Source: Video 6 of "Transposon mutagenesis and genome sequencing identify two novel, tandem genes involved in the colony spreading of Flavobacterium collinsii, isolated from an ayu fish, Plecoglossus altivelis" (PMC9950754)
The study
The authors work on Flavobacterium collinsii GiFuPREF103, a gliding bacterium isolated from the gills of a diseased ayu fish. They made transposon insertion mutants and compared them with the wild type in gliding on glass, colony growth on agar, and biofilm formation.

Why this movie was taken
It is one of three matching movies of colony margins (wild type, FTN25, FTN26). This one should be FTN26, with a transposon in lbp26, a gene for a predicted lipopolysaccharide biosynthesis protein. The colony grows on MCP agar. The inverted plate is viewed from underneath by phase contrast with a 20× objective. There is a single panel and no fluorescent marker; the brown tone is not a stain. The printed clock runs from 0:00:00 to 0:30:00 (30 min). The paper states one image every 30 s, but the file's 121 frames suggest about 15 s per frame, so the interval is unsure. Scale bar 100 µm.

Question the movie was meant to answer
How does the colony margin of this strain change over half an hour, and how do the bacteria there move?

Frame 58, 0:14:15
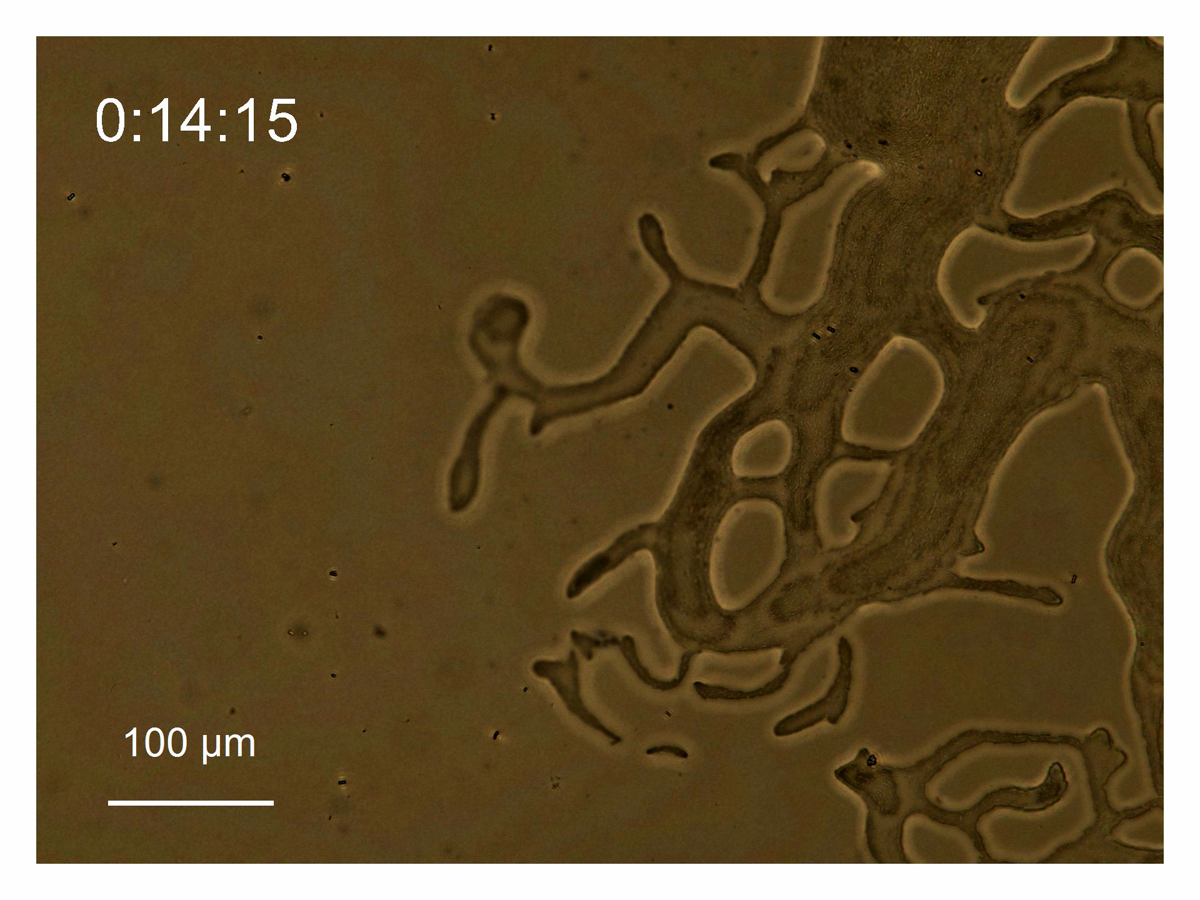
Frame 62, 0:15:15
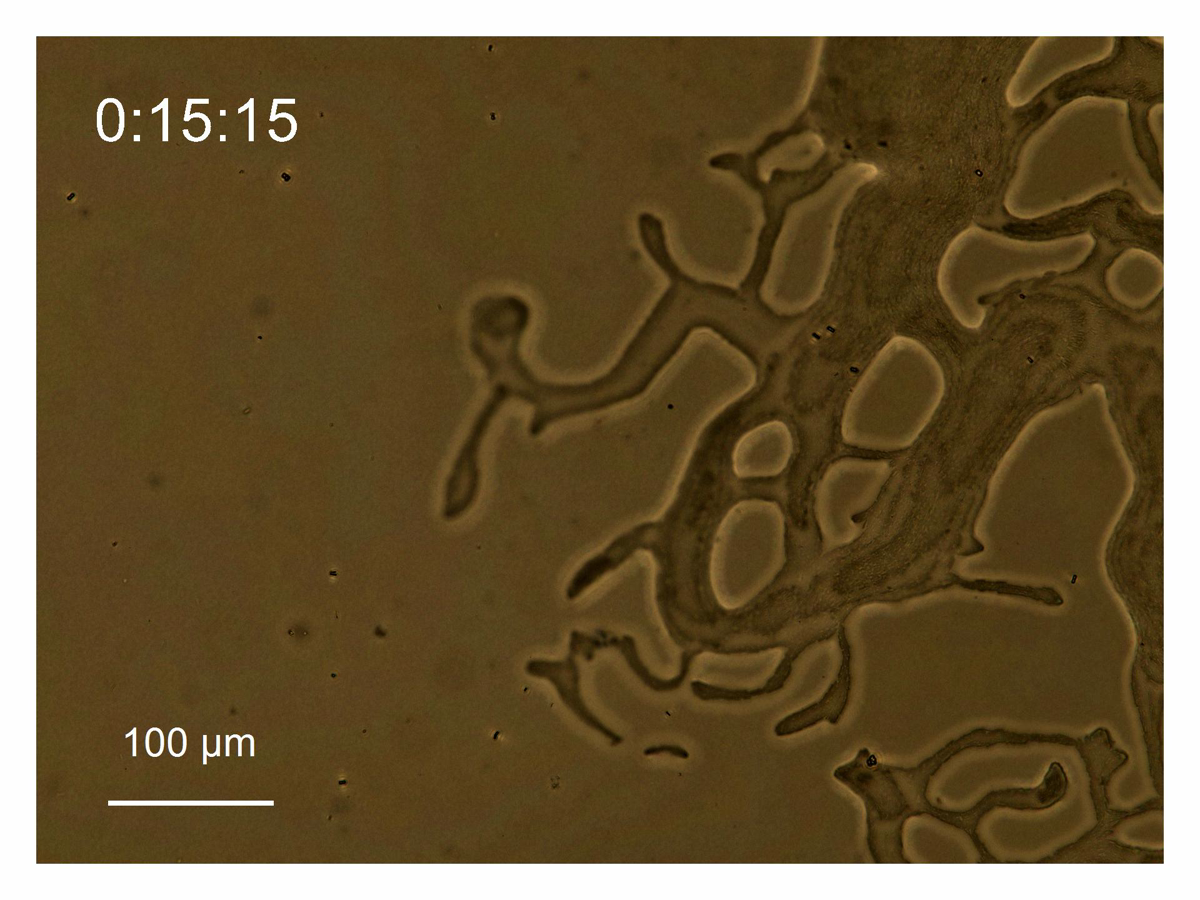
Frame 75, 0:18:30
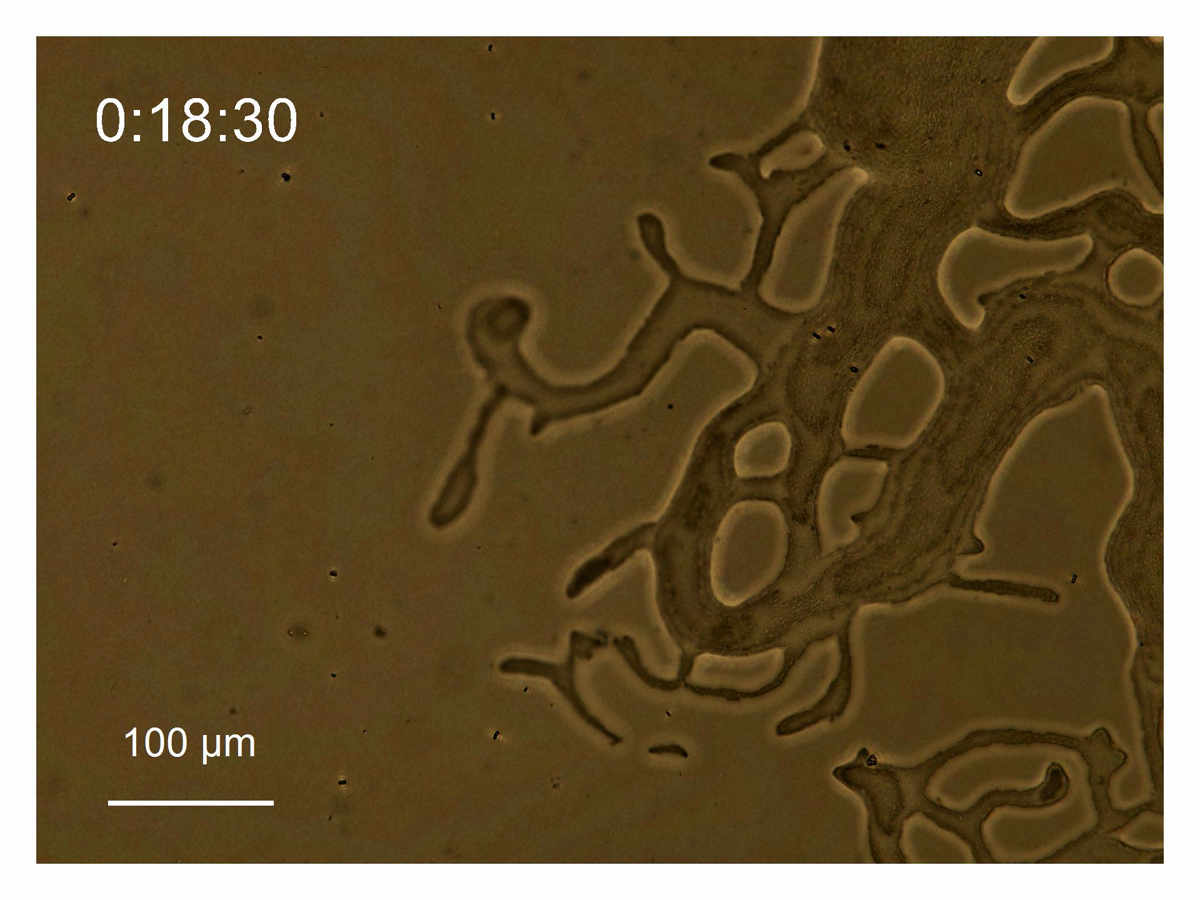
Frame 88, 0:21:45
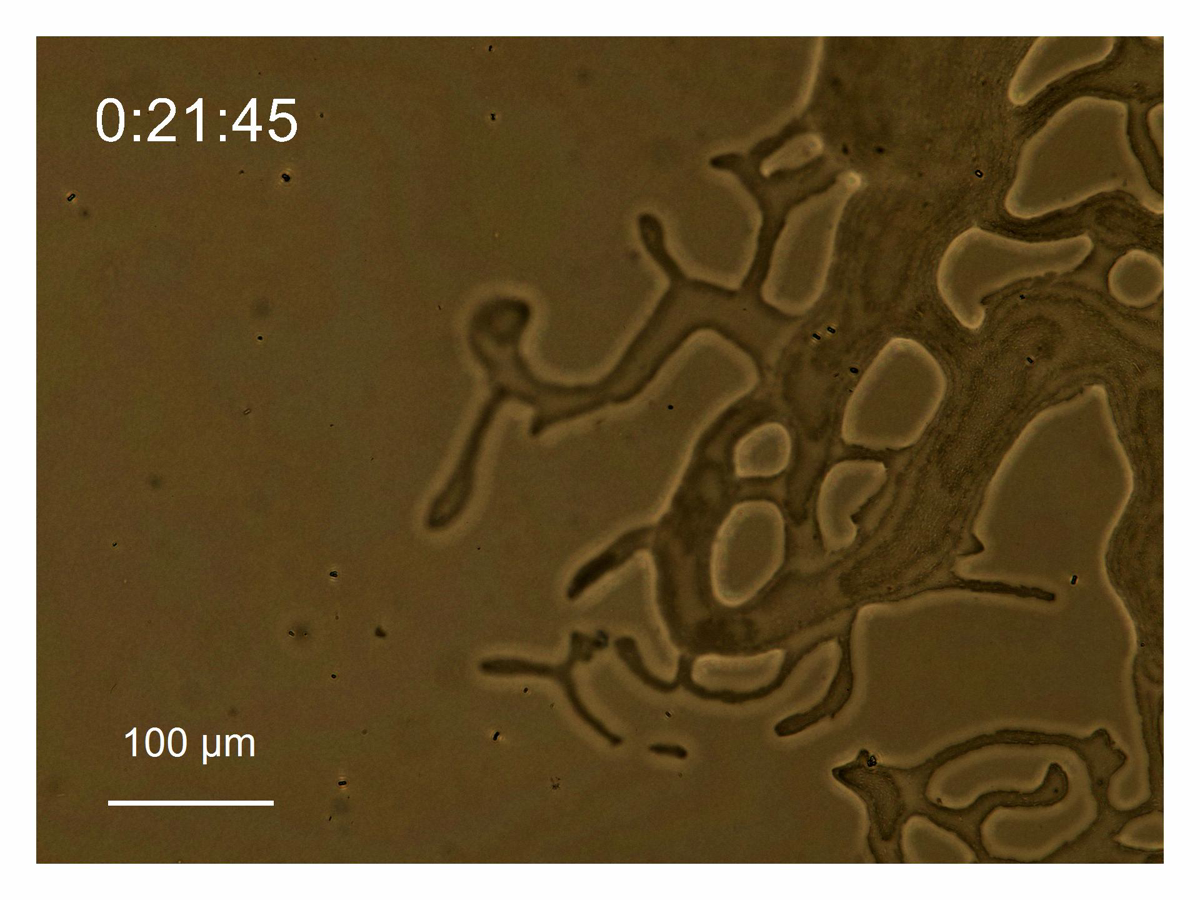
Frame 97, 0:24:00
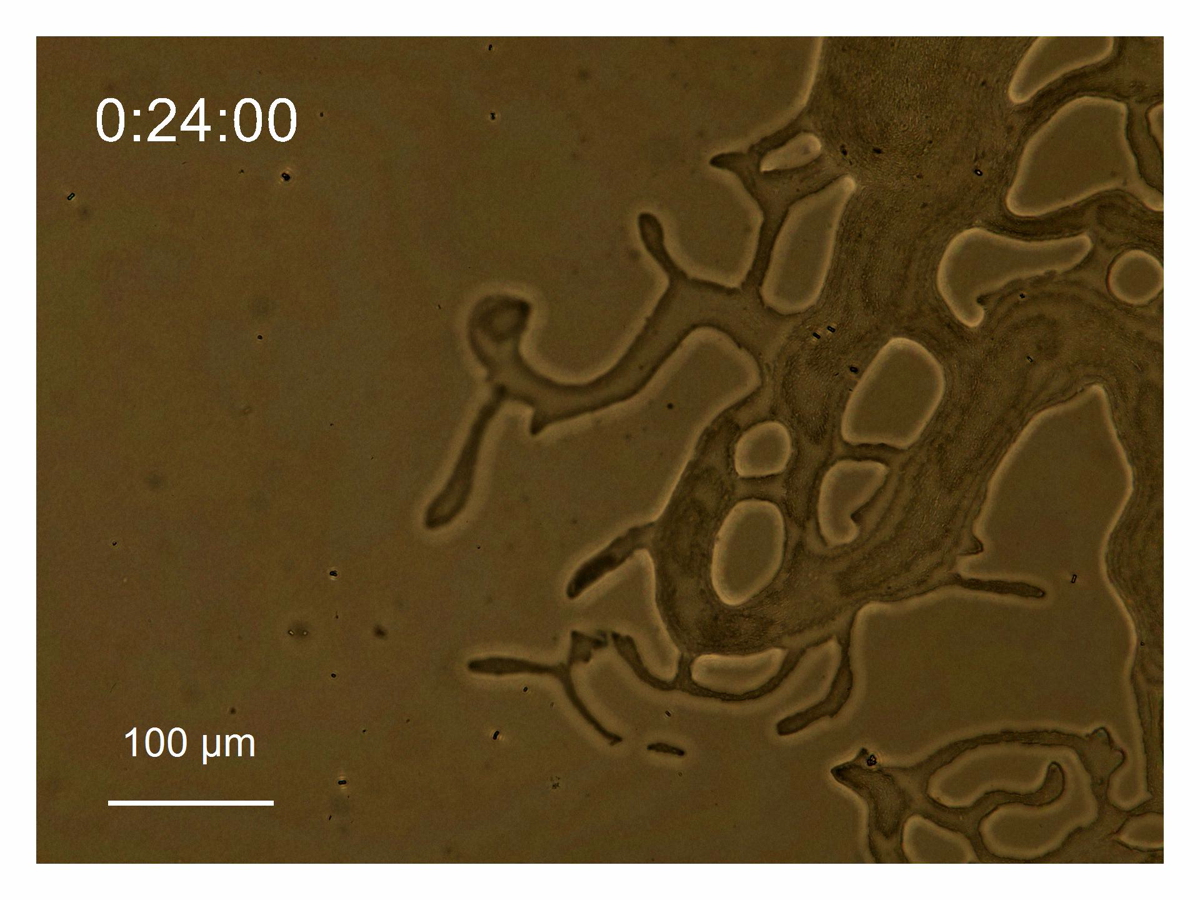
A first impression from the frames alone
A detached cell group advances onto uncovered agar and gradually slows, as a fixed motor or material budget might. The frames show the strand separating from the loop, forking, and extending its outer prong about 40 µm. Its pace falls gradually from about 5 to 4 to 3 µm per minute, then it stalls. For part of this time even the cluster at its base is parted from the loop by bare agar. A passive film should shorten and round up, so I infer that the strand's own cells push the film edge. The smooth slowing suggests a finite pool of cells or fluid. The slowing overlaps quietening elsewhere, so a global cause is possible.

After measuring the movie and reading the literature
A broken-off bacterial strand creeps, then stops
In a slow-spreading mutant of a gliding fish bacterium, one strand already separate from the colony crept over bare agar and, around the time it touched a neighbouring cell cluster, pushed out a 41-micrometre prong that sped up, slowed and stopped; why it stopped cannot be told from this movie.

First, what could not be tested: there is no gliding-blocked colony, no film-thickness or cell-number measurement, and only one movie per strain. The force and the cause of the stop are therefore inference.

A gliding Flavobacterium colony spreads as a thin wet film. The question was whether a piece cut off from the colony can advance by itself and then run down as its own supply is used up.

The movement is real, as one event. The prong advanced 41 µm between frames 58 and 100, then stayed put, with drift under 0.3 px. Two corrections apply. The strand was apart from the start, but was joined to the small cluster at its base from frame 59, except frames 63-65. That joint body was visibly parted from the loop in frames 78-92, when the tip still advanced about 8.5 µm. And the pace did not simply fade: it rose from 0.4 to 5.5 µm/min, dropped to about 3 and stopped sharply near minute 24.

Groups moving by themselves is the likelier reading, with limits. Of four groups parted from the trunk in this field, two shifted more than 10 µm and two did not. Wild-type groups moved that far in 38 of 47 tracks, FTN25 groups in 0 of 8. Gliding-driven movement of cell groups is known in F. johnsoniae, including the fjoh_0352 mutant.

The fixed-budget idea is not supported, though not excluded. Area rose by about 23% rather than staying constant, and a resting strand did not. But area also rose while the body was cut off, so inflow is not shown either, and phase-contrast area is only a proxy. An attached finger slowed similarly, several minutes earlier, so detachment is not needed for slowing. Against my first report, detached wild-type rafts also slow (median late/early speed 0.73), and 5 of 22 have a stall or pause of over four minutes; their speed shows no clear dependence on size. That removes one argument against a budget, and makes stalling ordinary. A field-wide slow-down, a local wetting limit and film flow remain open.

The paper describes gliding groups for wild type and says they were not observed in FTN26, which extends protrusions. Figure 4B shows this field with the detached strands unremarked. What is left as new is small: in one mutant movie, two parted pieces, originally one, still crept slowly.

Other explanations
1. Fixed motor or material budget. For: width falls as length grows; the tip advanced 8.5 µm while cut off; some detached wild-type rafts slow and 5 of 22 stall or pause. Against: area rises 23% instead of staying constant and goes on after the stop; speed first rises and the stop is abrupt; an attached finger stalls too; wild-type speed does not depend clearly on raft size (Spearman 0.16, p 0.33, 38 tracks; this tests speed, not stall distance). About 15%.
2. Field-wide slow-down (drying, oxygen, light, cooling). For: trunk activity falls from about 2.7 to 1.6-1.8 while noise is steady; two fingers stall; wild-type rafts also slow in their movie (median 0.73). Against: stalls differ by 4-6 min; activity is 2.4 again at minute 26-28; the fragment shifts as the prong stops. About 30%.
3. Local wetting limit, pinning or obstacle. For: abrupt stop; a faint defocused smudge lies at the stopping place, but may be in the optics. About 20%.
4. Passive film flow or dewetting. For: thinning necks, break-up and rejoining look liquid; no gliding-blocked control. Against: fragment extends, draws back and extends again; prong branches outwards. About 20% as the main cause.
5. Drift, refocus or repeated frames: excluded for tip position; focus still affects area.

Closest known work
PMC9950754 (source; opened): detached wild-type groups glide; FTN26 said to lack them. Left over: in one FTN26 movie two parted pieces do creep.
PMC8481357 (nearest other paper; opened, passages): F. johnsoniae biofilm-like microcolonies move themselves and merge; the fjoh_0352 mutant (pep25 orthologue) also does, and CCCP reduces it. Same: self-moving detached groups, even in a related mutant. Differs: spheres under oil on glass; other gene of the pair; flat strands on agar not treated in the passages read.
PMC7918930 (opened, passages): clusters at branch tips lead the spreading colony on agar; sprB mutant static. Differs: no detached-strand stall in the passages read.
PMC5879114 (opened; search terms gave no match) and PMC12376047 (opened, passages): nothing on this point found. PMC7807042, PMC8269157: abstracts in search results only.

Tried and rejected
Drift and repeated frames. Exponential saturation. Constant area. 'Wild-type rafts do not stall', my own earlier statement: tested and withdrawn (5 of 22 stall or pause). 'Area rise means inflow through the cluster': not supported, as area also rose while the cluster was cut off. Scale bars of the other movies: measurement failed three times. Crashed runs: the raft trackers in checks, redone in 24 and 40. Attached-finger values before minute 8 in a check are segmentation jumps. Literature searches 26-29, 35, 36 found nothing closer on stalling detached strands.

